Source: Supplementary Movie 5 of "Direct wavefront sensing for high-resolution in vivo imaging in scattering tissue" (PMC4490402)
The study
The authors measure the optical distortion (aberration) caused by mouse brain tissue, using a near-infrared fluorescent guide star made inside the tissue, and apply a correction with a deformable mirror (adaptive optics, AO).

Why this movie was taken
It tests AO in functional imaging. Two-photon time lapse in the primary visual cortex of a living Thy1-GCaMP6s (GP4.3) mouse, 500 µm below the pia, through a cranial window. Grey signal is GCaMP6s, a calcium indicator (brighter when calcium rises). The guide star was iRFP713, expressed from a virus; the wavefront was measured at the imaged location. Left panel: AO OFF; right panel: AO ON. Drifting gratings in eight directions were shown for 5 s (10 imaging frames) each, interleaved with 5 s of black screen, five repetitions, 800 frames collected per session. The striped symbol with an arrow at top left presumably marks the grating being shown. The file has 800 frames but only about 400 distinct ones, so time per frame is unsure. No clock; scale bar length is not stated for the movie.

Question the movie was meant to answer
How do the calcium signals seen during visual stimulation compare without and with AO?

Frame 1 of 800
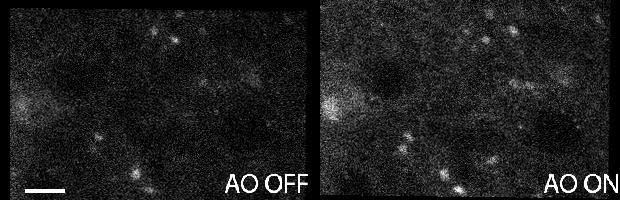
This is a patch of living mouse primary visual cortex, 500 µm below the pia, probably near the layer 4/5 border. In Thy1-GCaMP6 mice mostly projection neurons carry the indicator; GABAergic cells do not, and layer 4 cells were not seen to express it (PMC4177405). Labelled bodies here are therefore probably layer 5 pyramidal cells, and many processes their dendrites. When such a neuron fires or receives strong synaptic input, calcium enters through voltage-gated channels and NMDA receptors, binds GCaMP6s and brightens it. The signal then falls as calcium is pumped out and the indicator unbinds, with a mean half-decay of 0.36 s in V1 and 0.65 s in another cortical area of GP4.3 mice (PMC4177405). Many visual cortical neurons prefer a particular grating orientation or direction, so the eight gratings should recruit different processes in turn, and the test is how faithfully each panel reports them.

No grating symbol is shown yet, and the tissue looks near rest. Weak GCaMP6s signal fills the neuropil, with bright spots that are probably dendrites cut in cross-section. The broad glow at one edge may be a labelled soma. Rounded dark areas are probably unlabelled cell bodies or vessels. The same landmarks recur in both panels, but with AO more spots stand out and the dark areas have clearer borders. That reflects a tighter focus, not necessarily higher calcium, and one frame cannot separate active processes from those simply rich in indicator.

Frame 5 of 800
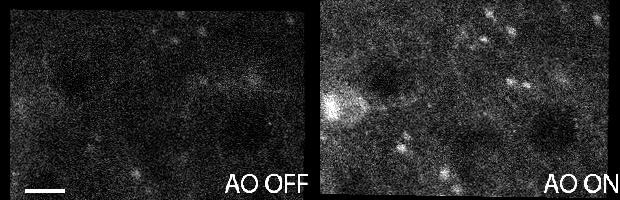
The labelled structure at the edge of the AO ON panel appears to have a spontaneous calcium rise. Its GCaMP6s signal changes little at first, then jumps and stays high, and a faint, thin process becomes visible running from it beneath the neighbouring dark area. A shared rise in body and process fits spikes opening voltage-gated calcium channels in a soma and its proximal dendrite, and strengthens the soma reading of the earlier note. The surrounding neuropil also brightens modestly, perhaps because many local axons and dendrites became active together. A small shift in focal depth could add to this, especially as one spot near the bottom fades while others brighten.

No grating symbol is shown, so this is probably ongoing cortical activity. With AO OFF, the same structure instead dims. If the two panels are separate sessions, that mismatch may reflect different spontaneous activity, so it cannot be credited to AO alone.

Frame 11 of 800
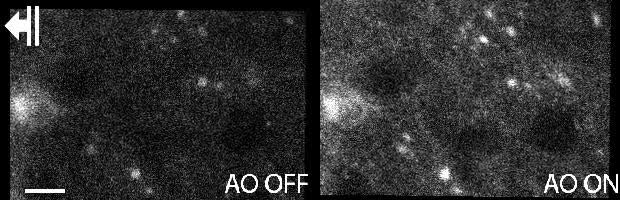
The neuron at the edge fires a strong calcium transient before the first grating appears, and the signal is already falling when the grating arrives. Its round soma brightens sharply in both panels, saturating with AO ON, and the thin process leaving it lights up too. This fits a burst of spikes opening voltage-gated calcium channels in the soma and carrying depolarisation into a dendrite. The process then fades while the soma stays above its lowest level, as calcium is pumped out and GCaMP6s unbinds. AO ON reveals the process farther from the soma.

Single spots also flash briefly. One of a central pair does so in both panels, but the brightest flash, in the group to the left of the bottom spot, appears only with AO ON, and the soma had begun to rise with AO ON before AO OFF showed anything. The matching soma peak therefore does not prove that both panels show the same instant. If they are separate sessions, the match could be chance, or a response to something common to the start of a session. As the grating appears, only the spot near the bottom has clearly begun to rise, and whether that is a visual response is not yet clear.

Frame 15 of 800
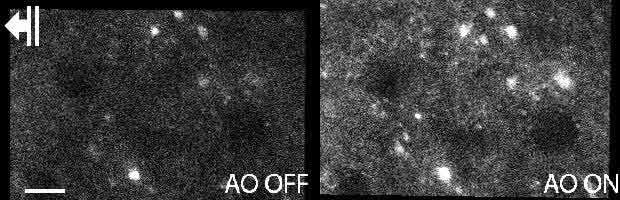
While the leftward grating stays on, a scattered subset of processes carries a stronger GCaMP6s signal, a possible first visual response. The spot near the bottom and one in the upper cluster brighten abruptly in both panels and stay bright. These spots are about a quarter of the soma's width or less, too wide for spines, so they are probably dendritic trunks cut across, and spikes or sustained synaptic input would keep calcium entering them. With AO ON, the elongated process above the large dark area also brightens strongly and the neuropil lifts, while with AO OFF that process stays a faint smear, so its activity would be easily missed.

The soma at the edge loses about 60% of its remaining excess signal between frames 11 and 13, roughly 1 s if a frame is 0.5 s. That fits calcium clearance in this mouse line, where GCaMP6s signal halves in a mean of 0.36 s in V1 and 0.65 s in another cortical area (PMC4177405). A spot at the far upper edge fades and one of a central pair is replaced by another nearby, so a small focal shift may also contribute to some changes; repeats of this direction must test which rises are visual.

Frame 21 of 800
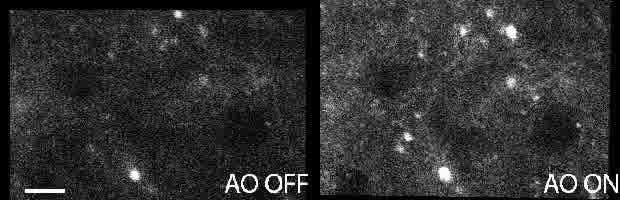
A few processes stay bright for the rest of the leftward grating and dim around its end, while others are unaffected. In the upper cluster, the left-hand spot holds its GCaMP6s signal in both panels until the grating goes off, then falls, more completely with AO OFF. A dendrite losing visually driven calcium entry would do this: the AO OFF spot loses over half of its excess signal in about 1 s if a frame is 0.5 s, within the range expected for clearance in this line. New faint spots beside it with AO OFF also leave room for a small focal shift. The neuropil dims with AO ON.

The spot near the bottom stays bright into the black screen, and the right-hand cluster spot peaks after the grating ends with AO ON. Lingering calcium, ongoing activity or simply abundant indicator could explain this, so brightness alone does not show tuning.

The elongated process above the large dark area fades abruptly while the grating is still on, so this direction probably drove it only briefly, near grating onset.

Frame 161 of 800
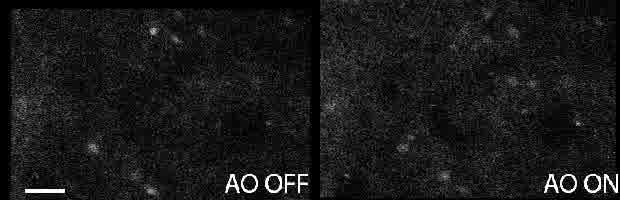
The first round of eight gratings has recruited different dendrites in turn, and the diagonal one that has just ended drove a further subset. In the black screen after the first grating, a long thin process and a short, thick one near the bottom spot light up with AO ON only, apparently spontaneously. The rightward grating then drives the bottom spot and the left-hand spot of the upper cluster in both panels, as the leftward one did. The structure above the large dark area saturates with AO ON during rightward, one diagonal, downward and upward gratings. During downward it is just as bright with AO OFF, and both panels show its tapering process and a beaded process beside the dark area, as expected if spikes carry calcium into the dendrites of one pyramidal cell.

During this last diagonal that cell rises only briefly. A spot to the left of the bottom one peaks midway in both panels, and with AO ON thin processes light up along their length that AO OFF does not show. The bottom spot is now dim in both panels, so its earlier brightness was activity, not just abundant indicator. After offset, two upper spots are bright only with AO OFF, which argues that the panels show different moments.

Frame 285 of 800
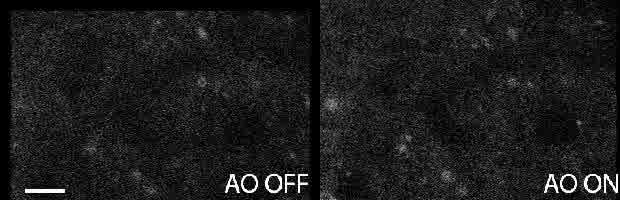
The tissue is back near rest after a second round that repeats much of the first. The bottom spot and the left-hand upper spot again respond in both panels to leftward and rightward gratings, so vertical bars drive them reliably. The structure above the large dark area, probably a thick proximal dendrite with its soma in the out-of-focus haze beside it, again stays quiet for leftward but saturates with AO ON for one diagonal, downward and upward gratings.

During the upward grating it saturates early and falls before the grating ends. Its tapering process and the beaded one beside the dark area light with it, and the surrounding neuropil lifts. This fits a spiking pyramidal cell whose voltage-gated channels let calcium into its dendrites, while many local inputs are active together. A neighbouring spot brightens before the symbol appears, so its rise is probably ongoing activity.

AO OFF catches the downward response almost as brightly, but the upward one only as a dim smear with a trace of one process, brightest just after offset when AO ON has already fallen. The two panels therefore behave like separate trials, and AO cannot account for the whole difference.

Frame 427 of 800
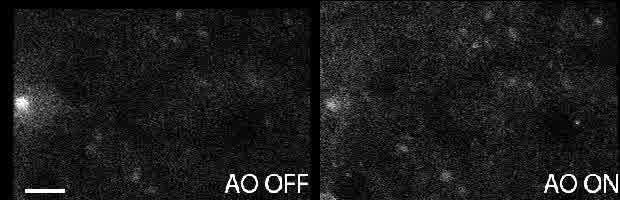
The cell above the large dark area has just responded strongly to the downward grating. In this round it has also responded to the rightward grating and to both diagonals that follow it, though hardly to leftward beyond an early brief rise. It is therefore broadly tuned but selective, rather than tuned only to horizontal bars. With AO ON it saturates during the downward grating, and GCaMP6s lights the same tapering and beaded processes, with a neuropil lift, as expected if spikes and shared local input drive calcium into the dendrites. With AO OFF the response is clear but weaker, rising early and peaking again just after offset, when AO ON has fallen. Both have now returned near rest.

During the black screen the structure at the edge then lights up, probably spontaneously: with AO OFF at frame 423, with AO ON at 425, and with AO OFF again at 427. The glow is now a compact spot only about a third as wide as the soma seen at the start, so it may be a proximal dendrite rather than the soma itself. Each fall takes about 1 s if a frame is 0.5 s, which calcium clearance in this line can explain.

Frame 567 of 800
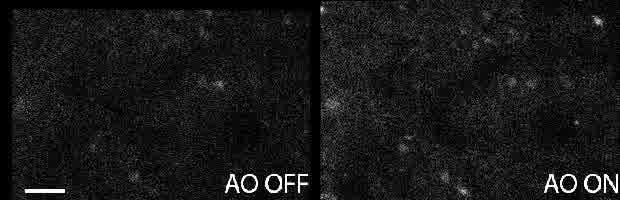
The tissue is again near rest after the cell above the large dark area responded strongly to a diagonal grating moving up and right. With AO ON its GCaMP6s signal saturates early, along with the tapering process, then starts to fall before the grating ends, perhaps as firing adapts. It has answered this direction in every round so far, together with downward and upward, but stays weak for the other diagonal axis. It is thus broadly tuned, not indifferent to direction.

Different processes peak in turn. A row of spots, probably along one dendrite or axon, lights first, and the upper cluster late, as expected if inputs arrive at different times. A long, thin process appears briefly in both panels midway; one like it appeared with earlier presentations of this direction, so it is probably visually driven, and AO OFF can detect it, though more faintly.

AO OFF shows the cell only as a faint smear this time, although it had shown the upward response brightly near the start of this interval. The structure at the edge was already bright with AO ON before the grating and dimmed, so its activity is probably not visually driven. AO OFF shows no such event, as expected if the panels come from separate trials.

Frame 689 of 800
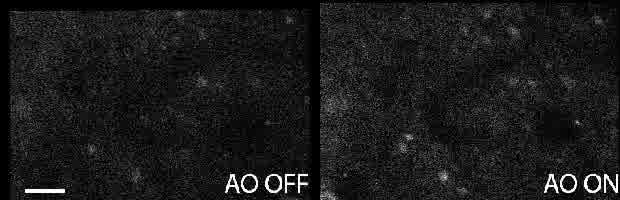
The rightward grating has just driven a broad response, and the tissue is again near rest. The spot near the bottom brightens in both panels and stays bright through most of the grating with AO ON, as it has for leftward and rightward gratings in every round. It is probably a dendritic trunk preferring vertical bars moving either way. It is bright again during the black screen, so visual drive is not its only source of calcium, and it nearly disappears midway with AO OFF and then returns, perhaps because firing lapsed or focus shifted.

The cell above the large dark area also saturates with AO ON, as it did for downward and upward earlier in this interval, but it was little affected by leftward or by the diagonals moving down-right and up-left. AO OFF shows only brief smears, much weaker than in the first rounds, so weaker firing or a change of focus in that session must add to any loss of sharpness.

In the black screen, a long process near the edge structure, the corner structure and the neuropil briefly light up with AO ON; AO OFF shows a fainter neuropil lift on that side. Spontaneous firing can do this, since GCaMP6s in this line can fall this quickly.

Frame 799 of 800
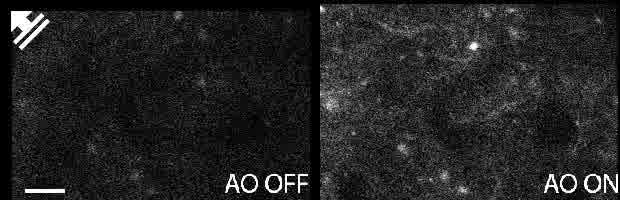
The final diagonal grating recruits different processes in sequence. With AO ON, a spot to the left of the bottom one is dim late in the black screen, brightens at grating onset, stays very bright for about three-quarters of the grating, then falls. It has responded to this direction more than to any other in all five rounds, so it is probably a tuned dendrite. AO OFF shows a weaker rise there, and its direction preference is not reliable. Later the neuropil lifts, and AO ON shows long, thin processes in the upper field and above the dark area, probably dendrites or axons with visually driven calcium. AO OFF barely shows them. An upper-cluster spot then flashes. Earlier in this round the cell above the dark area again saturated with AO ON for downward and upward, while AO OFF showed it strongly only around the end of the upward grating.

During the preceding black screen, the edge structure brightens only with AO OFF, then at grating onset mainly with AO ON, which again suggests ongoing firing. In two AO OFF frames of that black screen the dim image has been misaligned, with tissue and picture border shifted together, so the loss of the edge structure there says nothing about activity or brain motion.

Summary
Visual input and local activity in primary visual cortex drive spikes and synaptic currents; calcium then enters somata and dendrites, and GCaMP6s brightens. Each grating spans ten file frames, so a frame is about 0.5 s and the movie about 400 s. Before the first grating, a soma at the edge and its process fired without a stimulus (frames 5–11). Eight gratings then ran in the same order five times. The bottom spot and a left-hand upper spot, probably dendritic trunks, responded most to leftward and rightward gratings in every round and in both panels. The cell above the large dark area, with its tapering and beaded processes, responded most to up-right, downward and upward gratings, moderately to rightward and down-left, and weakly to the rest. A spot left of the bottom one preferred the last diagonal in all five rounds with AO ON. Between gratings the tissue returned near rest, interrupted by spontaneous events. Most fast falls are compatible with the decay reported for this line (mean half-decay 0.36 s in V1, 0.65 s in another cortical area; PMC4177405).

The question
AO ON reports more of the same activity, especially in fine processes. Direction-dependent signal that repeated over five rounds covered about 19% of the shared tissue area with AO ON and 5% with AO OFF (under 0.1% when directions were shuffled). Long thin processes at frame 799 are barely visible with AO OFF, and the spot left of the bottom one shows reliable tuning only with AO ON. Large bright structures gain less: the bottom spot and the upper spot have similar width and nearly equal peaks in both panels, and the cell above the dark area was as bright with AO OFF during the first downward grating. Its AO OFF response later shrank while AO ON stayed strong, so some of the difference is changing activity or focus. The panels behave as separate sessions: apart from stimulus-locked responses they hardly correlate. Large sideways jumps in a few dim AO OFF frames, all in black screens, are misalignments, not brain motion. AO ON saturation hides peak size.

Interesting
1. The edge structure lights up repeatedly, in both panels about 70% of the time in black screens, and no direction drives it reliably. It may follow arousal, movement or internal network state. I am confident that a soma fired at frames 5–11; later events are a compact spot about a third as wide, perhaps its proximal dendrite. Recording pupil, running and a calcium-independent structural marker would test this.

2. The cell above the dark area responds to at least five of eight directions. It is unlikely to be inhibitory, because the Thy1 promoter does not reach GABAergic cells (PMC4177405); a broadly tuned layer 5 pyramidal cell is more likely. Confidence is moderate: the pattern repeats, but the order never changes, so adaptation and tuning are mixed, and saturation flattens the differences. Randomised gratings and unsaturated images would help.

3. The neuropil lifts with most gratings, and the resting signal falls by about a quarter with AO ON, most of it between the first and second rounds. The lifts could be shared local input; the decline could be falling arousal, bleaching or focal drift. Confidence is moderate for both, low for the cause. Unstimulated recordings with a calcium-insensitive reference and pupil tracking would separate these.

